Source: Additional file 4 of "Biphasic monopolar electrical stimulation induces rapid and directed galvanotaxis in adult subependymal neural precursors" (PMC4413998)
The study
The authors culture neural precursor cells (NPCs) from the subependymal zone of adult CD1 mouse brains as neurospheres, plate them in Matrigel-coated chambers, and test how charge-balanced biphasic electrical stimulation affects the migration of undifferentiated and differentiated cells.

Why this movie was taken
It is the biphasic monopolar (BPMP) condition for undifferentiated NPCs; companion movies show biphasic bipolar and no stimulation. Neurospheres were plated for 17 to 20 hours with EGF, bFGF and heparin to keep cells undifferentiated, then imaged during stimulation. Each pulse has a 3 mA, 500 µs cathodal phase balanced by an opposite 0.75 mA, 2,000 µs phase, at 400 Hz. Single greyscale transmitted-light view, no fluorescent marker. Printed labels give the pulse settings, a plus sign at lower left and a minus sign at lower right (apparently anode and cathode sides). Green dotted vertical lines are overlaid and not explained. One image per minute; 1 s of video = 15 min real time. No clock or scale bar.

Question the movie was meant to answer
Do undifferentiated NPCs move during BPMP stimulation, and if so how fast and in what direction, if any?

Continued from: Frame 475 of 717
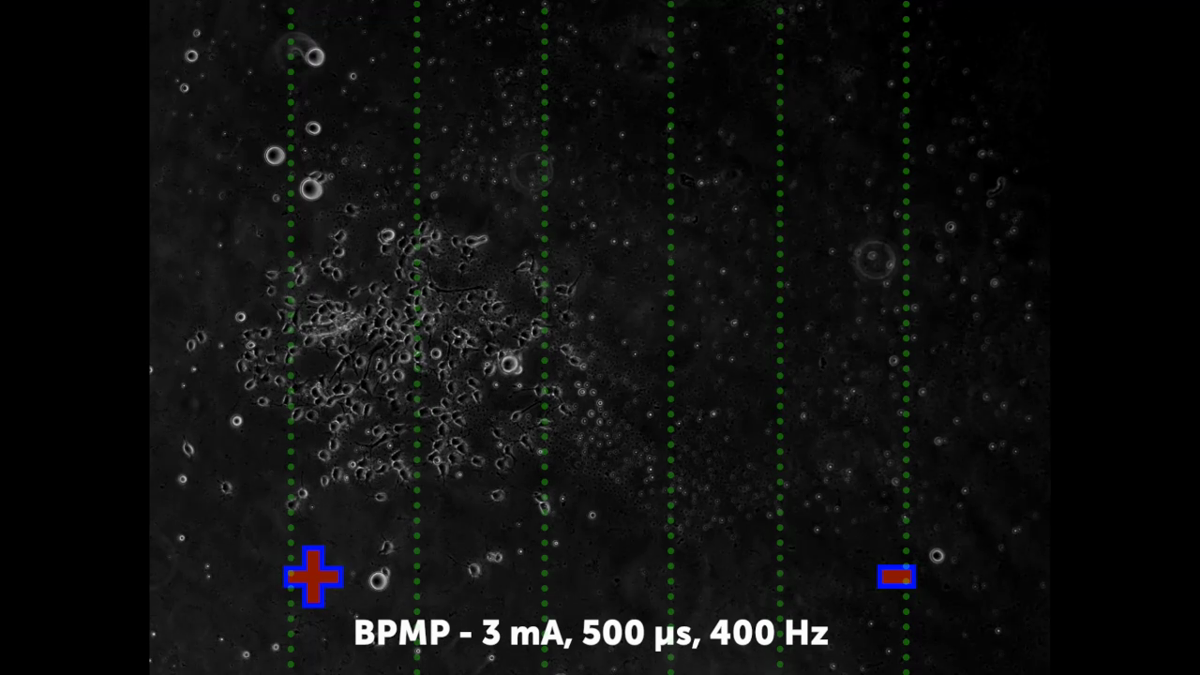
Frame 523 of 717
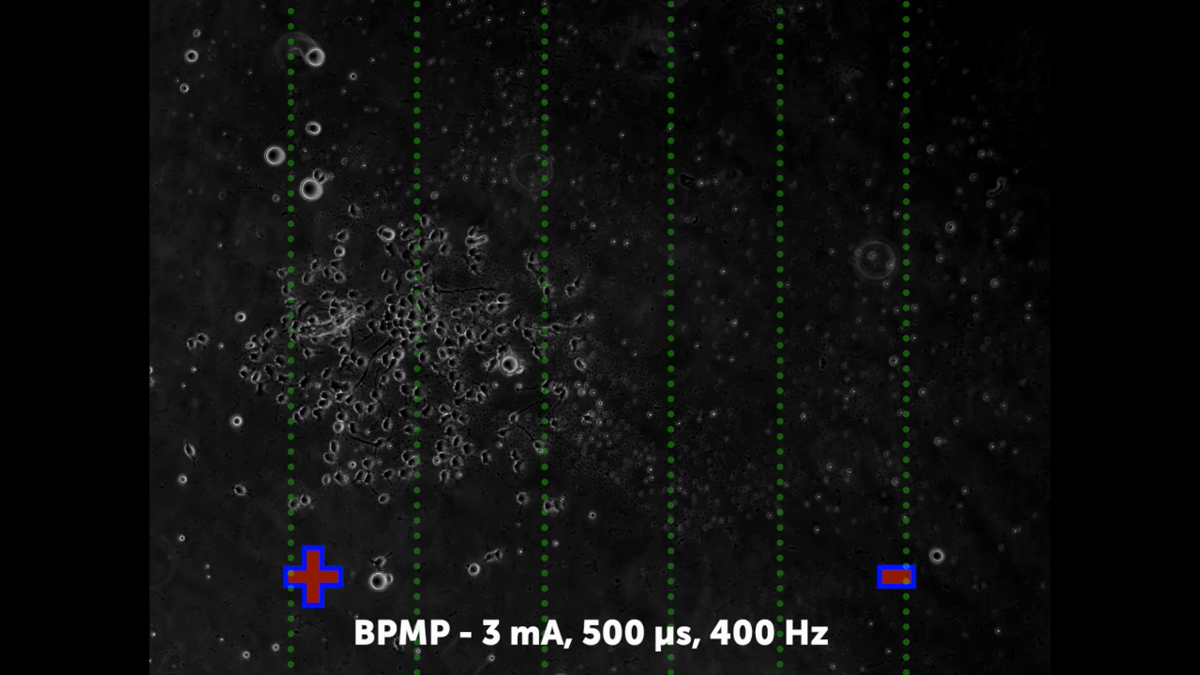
The progenitors are spreading cathode-ward into looser territory, and individual cells keep switching between crawling and near-stationary states. One isolated cell below the colony advances nearly two body lengths toward the cathode over about 24 minutes, and one on the lower anode side gains about one. Another moves downward to the large round body, where a smaller cell already sits, so headings remain biased rather than fixed.

The former leader's division completes: its two daughters stand apart as distinct lobes, then turn irregular and put out processes, re-adhering to the Matrigel while hardly advancing. Its former follower rounds up early in the interval, pulling in its trailing process, and stays a smooth sphere to the end; this is probably mitotic entry, though no cleft is visible yet.

The cathode-facing edge gains roughly another half to one body length, still as separate cells. Cells now move into the gap beside the dense patch and fill much of it, so that opening was temporary. Beneath the patch, the core opens to reveal long oblique processes, probably because cell bodies have moved off them, though new extension could contribute. Such processes leave open whether every cell remains undifferentiated.

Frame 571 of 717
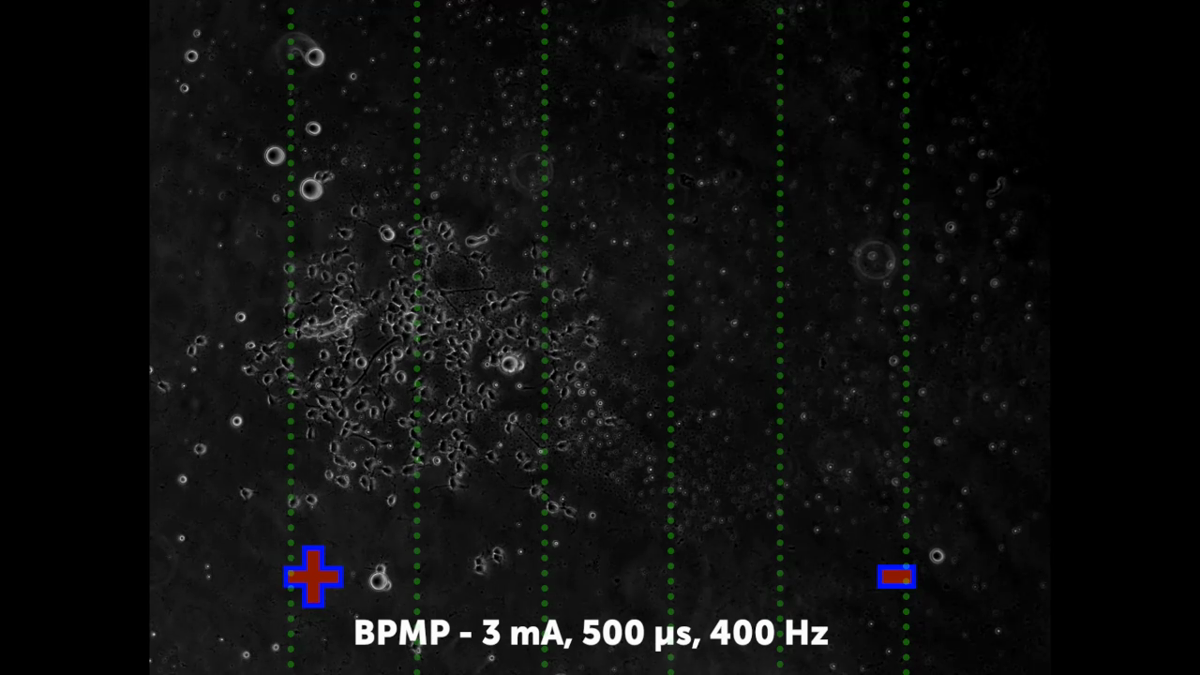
The progenitors are proliferating while they migrate, and the clearest evidence is the former follower of the lowest pair. After some 20 minutes as a sphere, it becomes a tight two-lobed profile within two or three minutes, stays that way for roughly a quarter of an hour, then its two daughters flatten beside the earlier pair. This settles last note's doubt in favour of mitosis over lost adhesion. A round cell at the upper anode-side margin does the same about midway, and by the end its two daughters are elongated and separating. Dividing cells hardly travel, as expected when mitotic rounding dismantles most adhesions, so cycling probably contributes to the uneven migration speeds.

Elsewhere the cathodal bias persists but is modest. Isolated anode-side cells gain about half to one body length, another enters from beyond them, and some cells barely move. Cells at the cathode-facing edge gain slightly more than those on the anode side, about half to one body length, still as separate cells.

The upper core opens into a rounder cell-free space as its cells leave. The process below it stays put, and the oblique one beneath the dense patch becomes clearer, probably because cells uncover it.

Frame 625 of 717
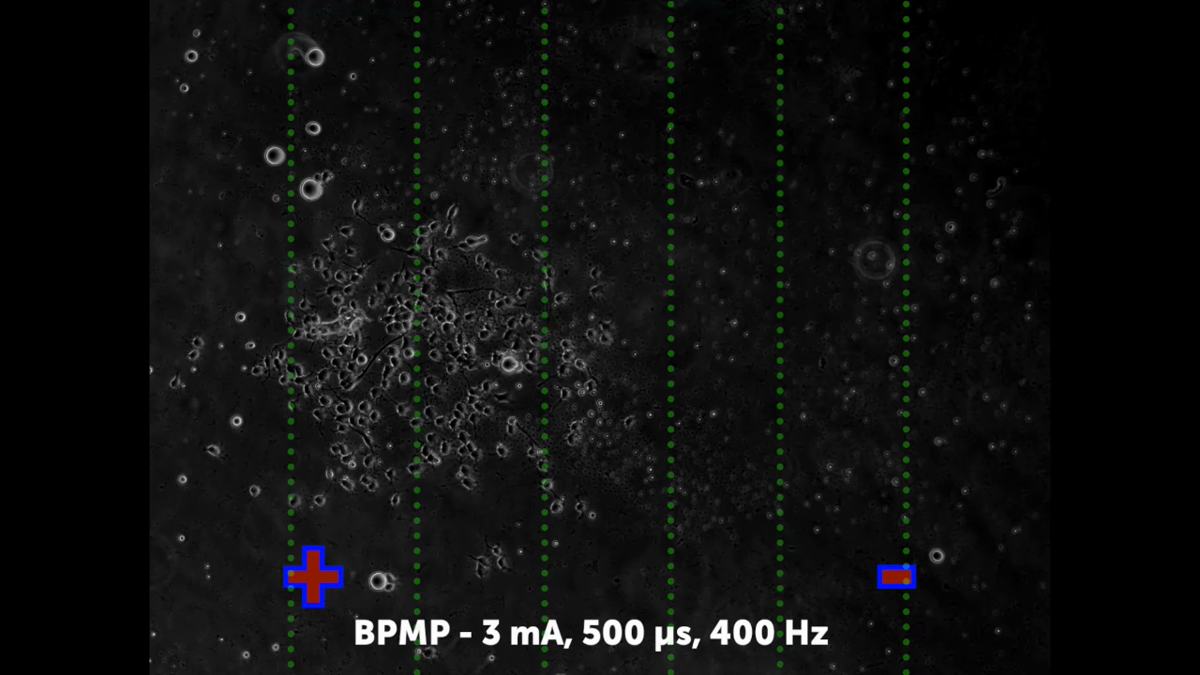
The progenitors keep crawling slowly toward the cathode, and the colony now moves as a loosening population rather than a spreading disc. Over about 27 minutes, two isolated cells on the anode side advance by nearly one body length and another by about half, and cells on the colony's anode-side fringe shift inward. The neighbouring pair further out hardly moves, so responses remain uneven. Single cells at the cathode-facing edge gain up to about a body length, still without forming a front.

A cell touching the large round body below the colony shifts to its cathodal side while that body stays put, which shows local traction rather than flow.

The lowest cluster, the daughters of the two divisions there, spreads into several irregular profiles with processes but makes little net progress, as recently divided cells would while rebuilding adhesions and fronts. At the upper anode-side margin, the newly divided daughters have elongated and dispersed among their neighbours, so that division also ran to completion. A compact bright doublet close by is a stationary round body with a small cell attached, not a division.

In the upper core, the cell-free space persists, and the oblique process below the dense patch is exposed along more of its length, probably as cell bodies move off it.

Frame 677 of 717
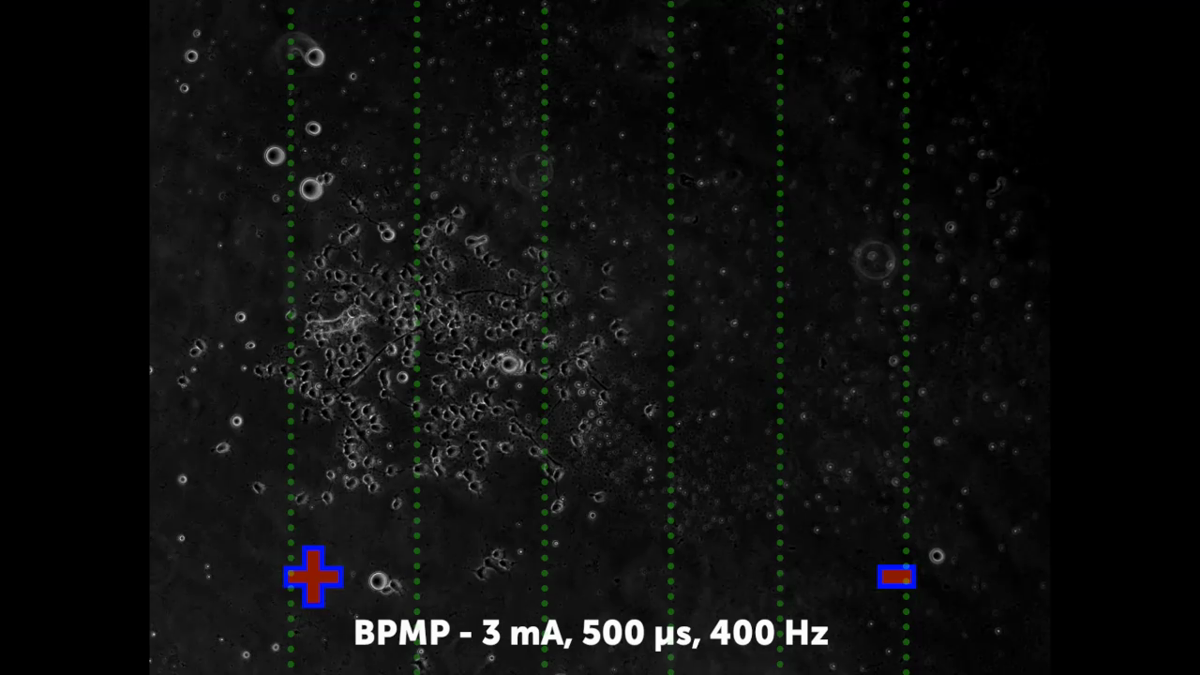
The progenitors keep migrating toward the cathode, and the largest gains are now at the cathode-facing edge. Over about 26 minutes, a small group beyond that edge and the farthest single cell each advance by roughly one to one and a half body lengths, while isolated cells on the anode side gain about half to two thirds and the large round bodies hold still. At the cathodal edge, outward spreading and the cue point the same way, which probably explains the faster progress; on the anode side they oppose each other, so the continued inward movement there is the cleaner sign of direction. The edge cells still travel singly rather than as a front.

Division continues inside the colony. A long-rounded cell beside the oblique process, below the dense patch, pinches into two lobes early in the interval, and both lobes then lose their bright outline as they flatten among their neighbours. The lowest cluster of recently divided cells again makes little net progress.

The process near the lower cathodal edge becomes visible along more of its length, either uncovered by departing cells or newly extended.

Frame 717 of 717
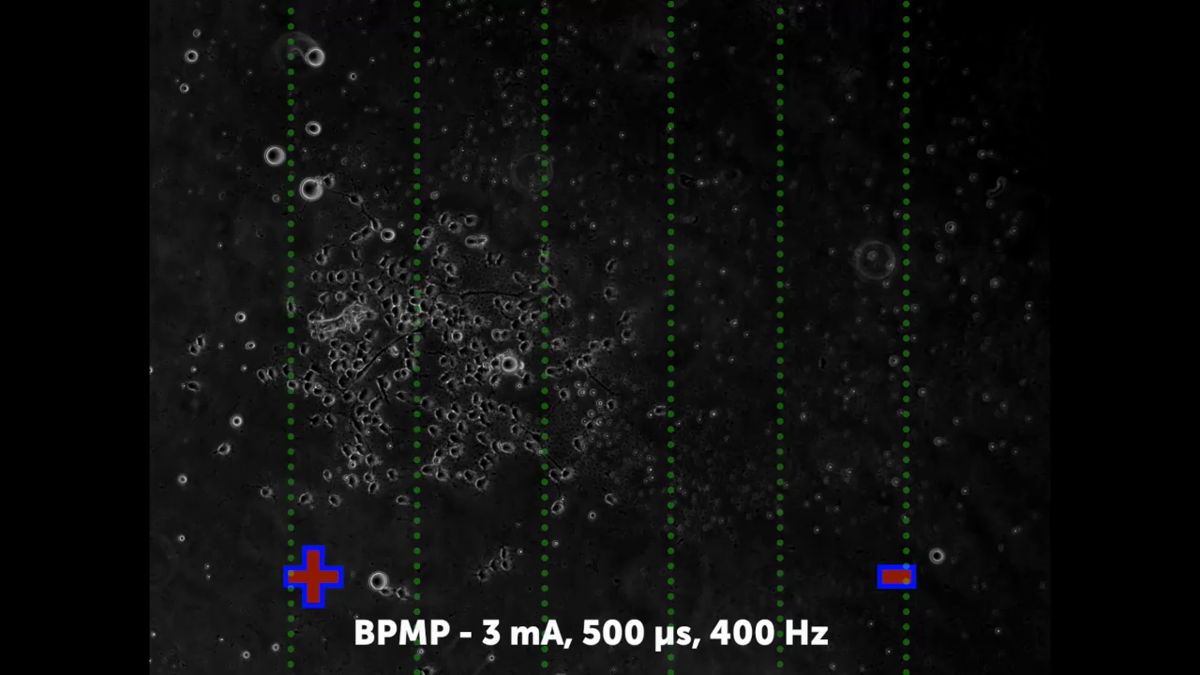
The progenitors are still dividing and drifting toward the cathode as the recording ends. Below the dense patch, a cell that had been round for about an hour or more cleaves midway through these 20 minutes, and its two daughters sit side by side, still compact and bright, at the end. The round cell just above becomes granular and loses its clear centre at about the same time; it could be dividing along the line of sight or dying.

The farthest single cell advances by roughly two thirds of a body length, and two isolated anode-side cells gain about half to two thirds, while another barely moves. The lowest cluster shifts little. The horizontal process in the upper core shows farther toward the cathode, by exposure or extension.

Over about 6 hours, the cells therefore show a slow, uneven cathodal bias without a collective front: the anode-side margin has moved inward by three to four body lengths while the cathode-facing edge has moved outward. In the companion unstimulated movie the two margins instead spread apart equally. That contrast supports stimulation as the cause, and unequal phases probably polarise cells despite balanced charge, though one colony per condition is a thin comparison.

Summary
Neural precursors crawl on Matrigel by actin-driven protrusion, adhesion and rear contraction. A directional cue works by making fronts on one side more likely to persist. In DC fields this is known to involve polarised receptors and PI3K; here that remains inferred. At the start, a flattened neurosphere colony sat near the anode side. During the first half hour the colony barely shifted, although about four in five trackable cells already ended nearer the cathode, and by about 1 h isolated cells showed a repeated cathodal bias. By about 2 h the anode-side margin was moving inward, which spreading alone would not produce. From about 2 to 5 h the colony loosened and gaps opened in its core, one of which later refilled, while single cells advanced at the cathode-facing edge. By about 6 h the anode-side margin had moved inward by three to four body lengths and the cathode-facing edge had gained more, without forming a continuous front. Large round bodies stayed put, arguing against flow. Cells varied in speed and heading, and several stopped to divide, so proliferation accompanied migration.

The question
Yes, these precursors move during BPMP stimulation, with a net bias toward the cathode side. Comparing frames 1, 247, 391, 571 and 717 shows the anode-side margin moving inward and the cathode-facing edge advancing, while the round bodies hold still after a small early image shift. Motile cells moved toward the cathode at about half a body length per hour at first and about one per hour later; the fastest single cells reached three to four per hour over half an hour, and some were stationary. The companion movies look different: without stimulation both margins spread outward about equally and the colony's midpoint stays put, and with bipolar pulses the spread is outward with only a very small net drift. That supports a role for the unequal phases, but it is one colony per condition. I cannot give micrometres per hour without a scale bar. Timing assumes that each one-minute image fills two video frames, as repeated images in the unstimulated companion show. In a DC field the same kind of cell is reported to move at about 1.1 µm per minute, against 0.2 without a field (PMC3166127).

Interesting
First, cells divide while migrating. Both cells of the lowest pair rounded, cleaved after about 20 to 25 minutes and re-spread as daughters (frames 423 to 591), and at least five more rounded cells became two-lobed elsewhere (about frames 217, 405, 541, 635 and 697). Mitotic adhesion loss may therefore lower average speed, and daughters might need to re-establish direction. I am confident about division but not about its effect; a live histone reporter with lineage tracking would test it.

Second, the bright dense patch moved three to four body lengths toward the cathode while the free round bodies did not (frames 1 to 717). It may be a neurosphere remnant containing migrating cells, or debris dragged by them. The movement is clear, its cause is not; nuclear and viability dyes with traction imaging would help.

Third, long processes persisted or became exposed in the loosening core (frames 571 and 717). Some cells may be more differentiated, or migrating cells may leave trailing extensions. I am unsure; sparse membrane labelling, then nestin, GFAP and βIII-tubulin staining of the same field, could distinguish these.

